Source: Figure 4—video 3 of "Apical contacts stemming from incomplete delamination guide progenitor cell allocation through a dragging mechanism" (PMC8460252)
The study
Dorsal forerunner cells (DFCs) are the few progenitors of the zebrafish laterality organ. They arise from the enveloping layer (EVL), the surface epithelium that spreads towards the vegetal pole during epiboly together with the yolk syncytial layer (YSL). The authors use live imaging, laser ablation and genetic disruption to ask how DFCs move.

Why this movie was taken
In some unmanipulated embryos a few DFCs develop apart from the main group, so single cells with or without an apical contact to the EVL/YSL can be compared. Tg(sox17::GFP; actb1::mCherry-utrCH) embryo: cytoplasmic GFP (green) in DFCs (this transgene also labels endodermal cells); F-actin (white) in all cells. Confocal z-stack maximum projections, dorsal view, animal pole to the top. Both panels show the same field; the left adds labels and tracks of three DFCs, marked at the start as detached (red) or attached (yellow, light blue). Starts at 60% epiboly (7 hpf); printed clock 0 to 134 min. Scale bar 50 µm.

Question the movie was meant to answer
How does each isolated DFC move over time, and does its movement relate to whether it has an apical attachment?

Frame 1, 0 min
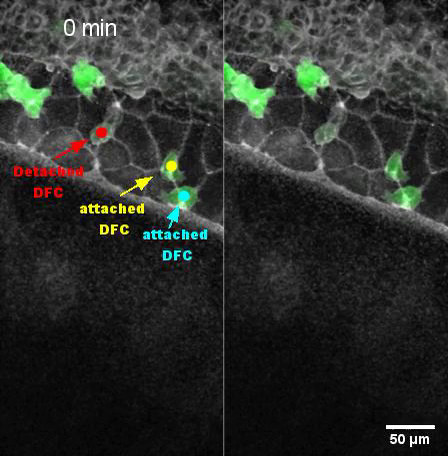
The zebrafish gastrula is in mid-epiboly, with its surface epithelium drawing vegetally over the yolk. Large, flat EVL cells, outlined by junctional F-actin, end at an actin-rich margin where they join the YSL; the bare yolk lies beyond. Small, crowded deep cells trail behind, leaving a zone covered by EVL alone. In other work, contractile and flow-generated forces in the YSL actomyosin band help pull the EVL margin vegetally. DFCs arise by apical constriction and ingression of EVL cells, and can keep a small apical contact with the EVL or YSL. That contact could tow a DFC along with the epithelium; a cell without one would depend on its own motility or on neighbours.

Three isolated DFCs set up the comparison. The light blue-tracked cell abuts the EVL–YSL margin, where an F-actin-rich focus probably marks its apical attachment. The yellow-tracked cell tapers onto EVL junctions some 35 µm behind the margin. The cell marked detached, with weaker sox17 reporter signal, lies at a similar distance, so starting position alone separates these two little. Projection flattens depth, so its overlap with EVL outlines does not show contact. Brighter sox17-positive cells near the deep-cell edge may be DFCs or endoderm. No movement can be judged yet.

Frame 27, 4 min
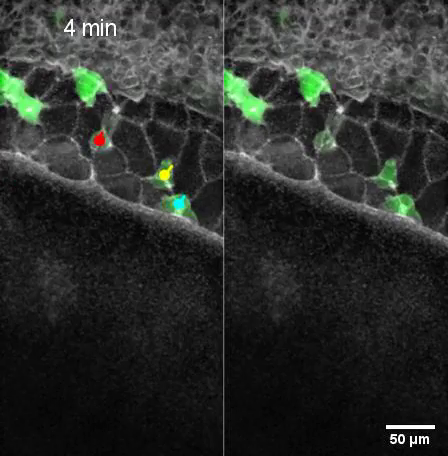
The epithelium and YSL margin advance vegetally, and all three DFCs move with them. The EVL–YSL boundary and nearby EVL junctions shift by roughly 8–10 µm. Both attached DFCs keep pace at about 2 µm/min in that direction and also drift sideways, as a nearby EVL vertex does. This fits towing through apical contacts, but shared tissue flow or whole-embryo drift would give the same pattern.

The detached DFC also moves vegetally, by about 8 µm, so lacking an attachment has not yet left it clearly behind. It may be carried by friction against the EVL or yolk surface, or be crawling; four minutes cannot separate these.

The yellow-tracked DFC changes shape, becoming triangular with a pointed side process along an EVL junction and F-actin concentrated at its vegetal end, probably near its apical contact. The light blue-tracked cell remains against the margin. The detached cell changes from an oval to an angular outline, with an F-actin-rich corner on its vegetal flank but no extended protrusion, and it still abuts the faint cell behind it. That corner could be the start of protrusive activity or part of an EVL junction below or above it.

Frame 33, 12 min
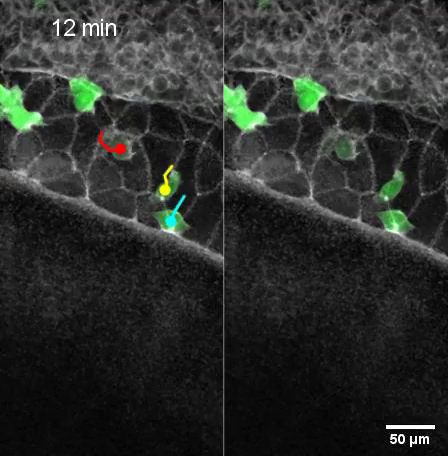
The detached DFC now slips relative to the surface epithelium, while the two attached cells travel vegetally with it. Over 8 min a junction vertex at the EVL margin advances about 20 µm. The light blue- and yellow-tracked DFCs follow by about 18 and 16 µm. The detached cell gains only about 10 µm vegetally, all of it in the first half, then moves almost purely sideways. Its sideways path, about 20 µm, runs against the slight lateral drift of the margin and crosses EVL outlines, so common tissue flow or embryo drift cannot explain it. Short F-actin-rich spikes on its advancing side suggest protrusive crawling, though pushing by the faint cell beside it is possible.

The attached DFCs look pulled: the yellow-tracked cell lengthens toward an F-actin spot at its vegetal tip, and the light blue-tracked cell narrows to a brighter F-actin focus at the margin. This fits traction through apical contacts, but tension was not measured.

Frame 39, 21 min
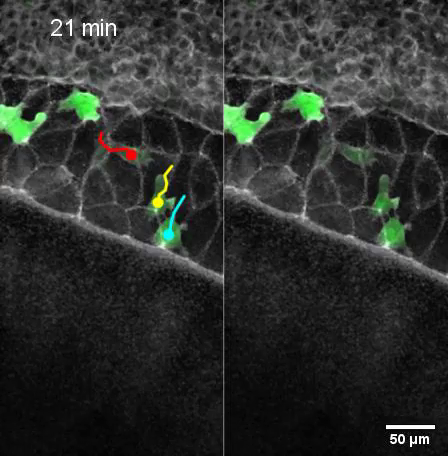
The detached DFC keeps moving on its own course while the EVL slides past it. Nearby EVL vertices advance about 11–15 µm vegetally and drift slightly to one side. This cell gains only about 6 µm vegetally, mostly in the second half, and shifts about 11 µm against that drift, passing across an EVL junction. It stretches along its path with F-actin-rich spikes in front, while the faint cell behind it stays near an EVL vertex and the gap between them widens. That favours protrusive crawling over pushing, and the sideways heading persists from the previous interval.

The attached DFCs keep pace with the epithelium. Their bodies advance about 13–16 µm, as do the EVL vertices beside them, and the yellow-tracked cell's F-actin spot about 12 µm. The light blue-tracked cell's F-actin focus stays at the margin and moves about 16 µm; the body trails it by only a few µm, which fits pulling from there but is too little to show it. The yellow-tracked cell draws out a narrow, round-ended rear behind a spread vegetal end with an F-actin spot, and extends side protrusions, so attachment does not abolish protrusive activity. Faint threads between the two cells may be their processes or an EVL junction seen in projection.

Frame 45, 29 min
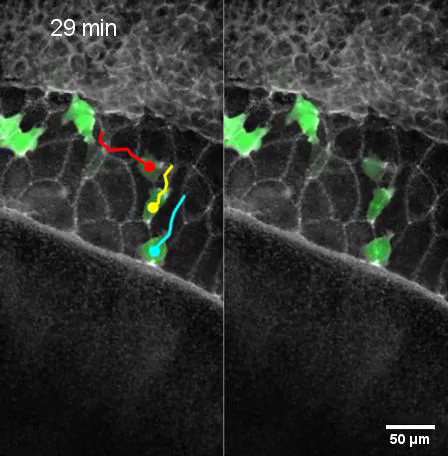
The detached DFC keeps crawling across the EVL. It covers about 20 µm at a steady 2.6 µm/min, moving diagonally: about 11 µm vegetally and 18 µm sideways against the EVL's drift. After compacting midway, it carries a short F-actin-rich protrusion on its leading side, consistent with renewed protrusive traction. The faint cell stays behind near its EVL vertex, further weakening the pushing explanation. The sideways heading has now lasted some 25 min. The DFC is closing on the yellow-tracked cell; chance and attraction cannot be separated.

The light blue-tracked DFC advances about 17 µm vegetally, matching a nearby margin vertex, with its F-actin focus still at the EVL–YSL border. The yellow-tracked body point gains only about 5 µm, but its tapered tip and F-actin spot move about 12 µm with an EVL vertex. Its rear draws in and its side protrusion shrinks, leaving a spindle. Probably its contact follows the epithelium while the body trails and reshapes. The gap between the attached cells widens, so they do not move as one unit.

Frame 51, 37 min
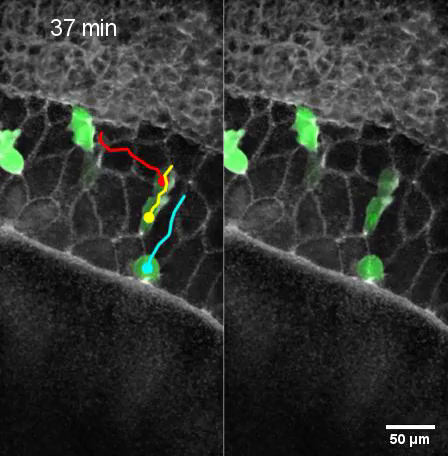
The detached DFC meets the rear of the yellow-tracked DFC and turns vegetally. For the first 4 min it continues mostly sideways (about 8 µm, with only 2 µm vegetally), while the yellow-tracked cell sends a broad side process and fine F-actin-rich extensions from its rear toward it. In the next 4 min the gap closes and the detached cell moves about 12 µm vegetally, its fastest vegetal movement so far, lining up behind the attached cell. The timing suggests that contact redirects it, probably through protrusions and DFC–DFC adhesion; in other work, lowered expression of the cadherin genes cdh1 and cdh2 accompanies poorer DFC clustering (PMC9539758). Projection cannot prove adhesion, and a chance turn remains possible.

The light blue-tracked DFC and its F-actin focus advance about 18 µm, near the margin's 20 µm. The cell extends a process toward the yellow-tracked cell's tip, then withdraws it and rounds up without slowing, so margin attachment suffices to explain its advance. The yellow-tracked body gains about 10 µm and its tip about 12 µm, still on an EVL vertex.

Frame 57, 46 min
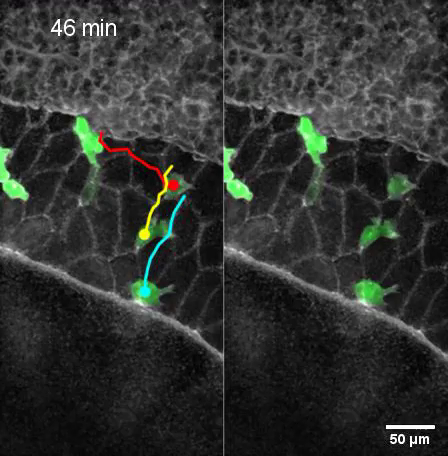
The detached DFC briefly moves vegetally while linked to the yellow-tracked DFC, then loses the link and falls behind. In the first 5 min a thin cellular bridge joins them and the detached cell gains about 8 µm vegetally. The bridge then parts, and in the next 4 min it moves about 8 µm sideways and slips some 3 µm back toward the animal pole. An F-actin-rich point forms on its leading side before separation, so its own protrusion probably helped break the link. This supports contact-dependent towing, but the turn noted earlier was transient.

The yellow-tracked body advances only about 5 µm while bridged, then about 13 µm as its rear shortens, a recoil expected if the link had held it back. Its tapered tip stays by the EVL vertex while a broad, spiky process spreads sideways.

The light blue-tracked DFC advances about 24 µm, matching its F-actin focus at the margin. It extends a forked side process without deviating, so attachment overrides sideways protrusion.

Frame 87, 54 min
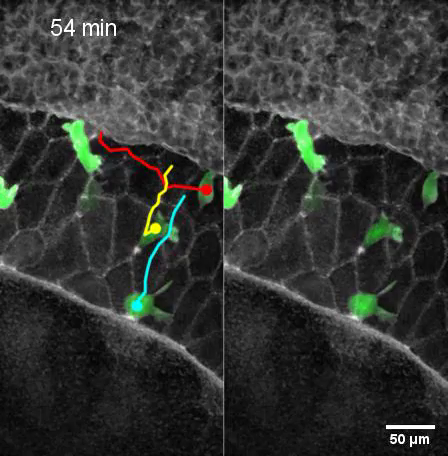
The yellow-tracked DFC is losing its mechanical coupling to the EVL, and its vegetal advance stops. A printed label marks its detachment at 50 min. By then its body has gone about 7 µm back toward the animal pole and 11 µm sideways, and it stays there to 54 min. Its F-actin-rich tip gains only about 3 µm over 8 min, while a nearby EVL vertex advances about 16 µm. The tip spot remains bright where EVL outlines converge, and the adjoining junction looks drawn out. Probably the contact is under strain and failing, although projection cannot show complete release. The cell keeps its side protrusions, so protrusive activity alone does not maintain its advance.

The detached DFC bursts sideways about 29 µm in 4 min, then slows to about 5 µm and elongates beside the deep-cell edge, gaining little vegetally. The light blue-tracked DFC, its F-actin focus still at the margin, advances about 15 µm with that focus despite two long side processes, serving as an internal control.

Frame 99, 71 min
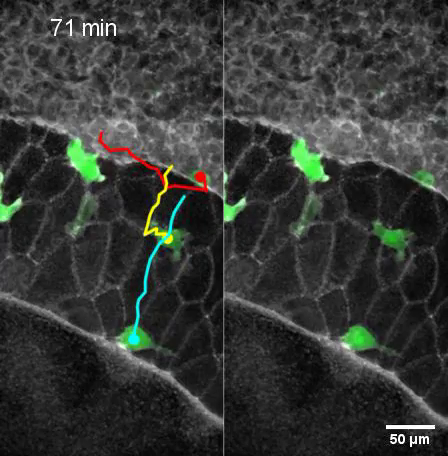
The yellow-tracked DFC has now released from the EVL, and the same cell switches from towed to wandering. Its body pulls away from the F-actin spot at its former vegetal tip: a gap opens by 58 min and nears 30 µm by 63 min. The spot rides vegetally with the EVL junctions and fades by 67 min, so it was probably a contact remnant left in the epithelium. The cell stalls, then crawls about 13 µm sideways and 10 µm vegetally, toward its broad F-actin-rich protrusions, while a nearby EVL vertex advances over 20 µm. Protrusions move it, but without the epithelium's speed or direction.

The light blue-tracked DFC, its focus still at the margin, advances a steady 34 µm while its side processes come and go.

The detached DFC stalls, rounds up and retreats about 14 µm toward the animal pole as the advancing deep-cell front overtakes it. It now overlaps that front, perhaps adhering to deep cells, though projection cannot show contact.

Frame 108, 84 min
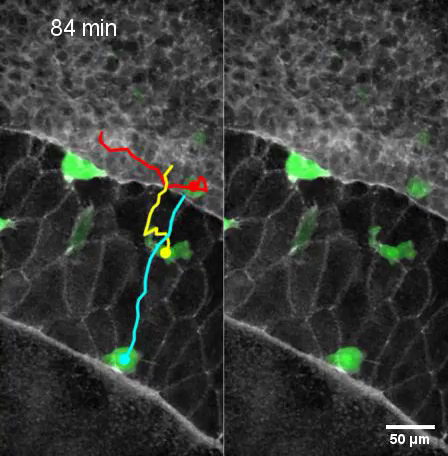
Apical attachment continues to predict which DFC keeps up. The light blue-tracked cell advances about 20 µm vegetally and drifts 10 µm sideways, matching a nearby EVL vertex in both directions. Its F-actin focus stays on the margin, while its long side process thins to a faint thread without affecting its course.

The released yellow-tracked cell now heads mainly vegetally, so "wandering" no longer fits well. Its body gains about 14 µm while nearby EVL vertices gain 17–20 µm. Its rear barely advances, drawing out into a thin neck and bulb, while two lobes spread in front. Probably front protrusions or friction with the EVL move the body while residual adhesion holds the rear; the bulb could also be a fragment or another cell.

The detached DFC stays rounded and reverses its retreat, moving steadily about 10 µm vegetally and 6 µm with the tissue's sideways drift. It now lies just behind the deep-cell front, so passive carriage by deep cells probably replaces its own crawling.

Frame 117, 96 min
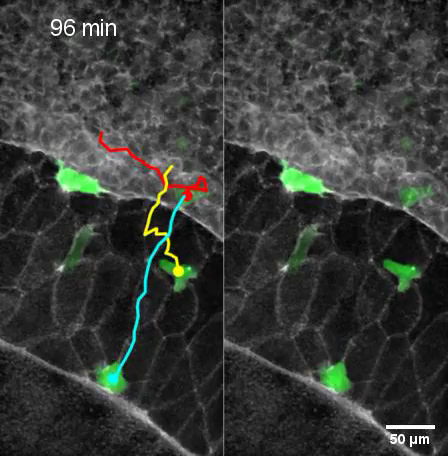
The released yellow-tracked DFC now crawls persistently by a stretch-and-retract cycle, its direction set by its own front rather than the EVL. It first extends sideways, gaining only about 6 µm vegetally in 8 min. Its leading lobe then bends vegetally, and the body gains about 13 µm in the last 4 min as a new broad protrusion spreads that way. The rear bulb stays connected, shrinks and is lost as the tail shortens, so it was probably part of this cell. The net vegetal gain, about 19 µm, nearly matches nearby EVL vertices (18–23 µm), but the cell moves 13 µm sideways against their roughly 10 µm drift. Detachment therefore costs it directional coupling more than speed here, though EVL friction may still help.

The light blue-tracked DFC again matches the margin, about 20 µm vegetally with the same sideways drift, despite a new animal-ward point.

The detached DFC advances about 9 µm, staying just behind the deep-cell front. It becomes irregular with side extensions, so carriage may not be wholly passive.

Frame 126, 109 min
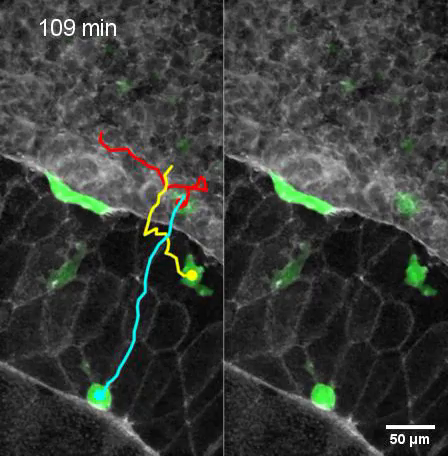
Detachment now costs the yellow-tracked DFC its vegetal advance as well as its directional coupling, so its near-EVL speed in the last interval was transient. It gains about 4 µm vegetally by 100 min, then almost nothing, while moving about 14 µm sideways against the tissue's drift; nearby EVL vertices gain 13–15 µm. Its front splits into competing lobes, including an animal-ward one, before it compacts around a small leading lobe. Opposing protrusions probably cancel traction, and the deep-cell front closes on the cell.

The light blue-tracked DFC, F-actin still concentrated at the margin, advances about 17 µm and drifts sideways with the EVL as it rounds up. Its animal-ward process thins, leaving a faint sox17-positive speck, either a fragment or still joined by an unresolved thread.

The detached DFC rounds up and gains only about 9 µm, and now sinks deeper behind the deep-cell front instead of keeping pace, weakening the idea of simple carriage by the front.

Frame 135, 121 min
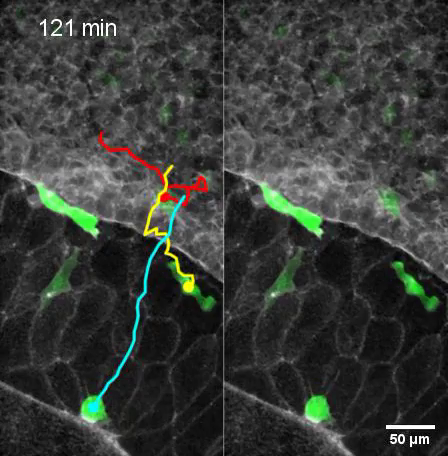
The light blue-tracked DFC is still carried by the epithelium, while the cells without a contact follow their own surroundings. It advances about 12 µm vegetally with the tissue's sideways drift, as nearby EVL vertices do, and its F-actin-rich base stays on the margin. By 113 min it again shows animal-ward processes near where the sox17-positive speck lay, favouring an unresolved thread over a fragment.

The yellow-tracked DFC resumes vegetal movement, about 12 µm in all, fastest at first, and no longer moves against the drift. It splits into competing lobes, gathers at its vegetal end, then stretches into a spindle with a blunt leading bulb and a trailing arm. Its stall was therefore temporary; renewed front traction, friction with the EVL, or both could carry it. The deep-cell front still closes on it.

The detached DFC makes no vegetal progress. It shifts about 16 µm sideways, more than the EVL's drift, and elongates as the front advances roughly 17 µm past it. Probably it now moves among deep cells, by crawling or local tissue flow.

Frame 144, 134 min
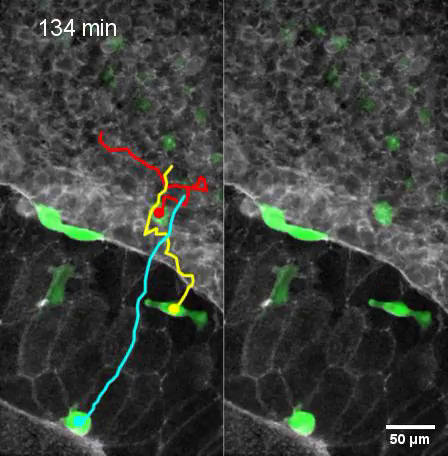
The light blue-tracked DFC is still carried by its margin contact. It advances about 14 µm vegetally with a similar sideways drift, close to nearby EVL vertices (about 11 µm), and its base stays on the F-actin-rich border.

The yellow-tracked DFC now outruns the epithelium while sharing its sideways drift. Its leading lobe gains about 17 µm, its body about 23 µm and its trailing arm nearly 40 µm, turning the spindle across the vegetal direction. Friction with a slower EVL cannot by itself explain this; front traction and retraction of the arm probably contribute. The deep-cell front gains only about 12 µm beside it and falls behind.

The detached DFC resumes vegetal movement, about 16 µm, and rounds up but stays behind the front, so deep-cell flow probably carries it.

Over 134 min, net vegetal gains are about 230 µm (attached), 145 µm (released midway) and 80 µm (detached). The yellow-tracked body made roughly 80% of the neighbouring EVL's vegetal gain both before 46 min and after 54 min. What changed most was direction: before release it followed the sideways drift (about 28 of 35 µm), afterwards it moved 18 µm against a 60 µm drift. With the stall at release, this supports apical towing, but three cells cannot prove causation.

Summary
The surface epithelium (EVL) and its YSL border move vegetally over the yolk, and a DFC joined to them by an apical contact is probably towed along. Throughout 0–134 min, the light blue-tracked DFC keeps its F-actin-rich base at the margin and follows it, despite sending out side processes. The yellow-tracked DFC follows EVL junctions, its F-actin-rich tip on an EVL vertex, until its contact fails at about 46–54 min. The body recoils and a gap opens from the tip spot (58–63 min), which rides on with the EVL and fades. The cell then stalls and crawls irregularly, at times slower and at times faster than the EVL. The detached DFC crawls sideways from about 8 min, links briefly to the yellow-tracked cell (37–42 min), then is overtaken by the deep-cell front (by 71 min). Later it moves vegetally in fits, probably carried partly by deep cells; another movie of this study shows DFCs leaving the main cluster and entering the deep-cell layer. Net vegetal gains are about 230, 145 and 80 µm. Protrusions move unattached cells, but not reliably along the epithelium's path.

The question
Partly answered: the association is clear, the cause is not proven here. The attached DFC moves smoothly with the margin (0–134 min), while the detached one turns, retreats and falls behind (8–71 min). The strongest evidence is the yellow-tracked DFC's reversal at release (46–63 min) and its lost direction: it followed the EVL's sideways drift before (about 28 of 35 µm) but moved 18 µm against a 60 µm drift after 54 min. Its average vegetal gain hardly changed, about 80% of the neighbouring EVL's both before 46 and after 54 min, so release cost it steadiness and direction more than net vegetal speed. In another embryo of this study, cutting an EVL junction ahead of two apical attachments made them recoil about 4 µm toward the animal pole within about 15 s, so such contacts do bear tension. Limits here: only three cells, positions differ, tension was unmeasured in this embryo, and projection hides contact depth.

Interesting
1. The released DFC leaves an F-actin spot in the EVL (58–67 min). Here F-actin is labelled in all cells, so it could be EVL junctional actin. In another movie of this study, with the F-actin reporter driven by sox17, detaching DFCs leave bright spots at the margin, which favours a contact remnant torn from the DFC. Fairly sure. Image a ZO-1 reporter with a DFC membrane label through a detachment.

2. A bridge briefly couples the detached DFC to the attached one: the first moves vegetally, the second slows, then advances as the bridge parts (37–46 min). An attached DFC might tow unattached neighbours. Suggestive, from one event. Cut bridges, or reduce E-cadherin in DFCs, and measure both cells.

3. An untracked, weakly sox17-positive cell ends in a bright F-actin spot that can be followed from 54 to 134 min. The spot advances about 90 µm, somewhat less than EVL vertices nearer the yellow-tracked cell (about 100 µm), with sideways drift in the same direction, though the margin stays far ahead. It may be another attached DFC, held at an EVL junction. Moderate confidence; projection cannot show the contact. Check contact in optical sections and ablate the spot.

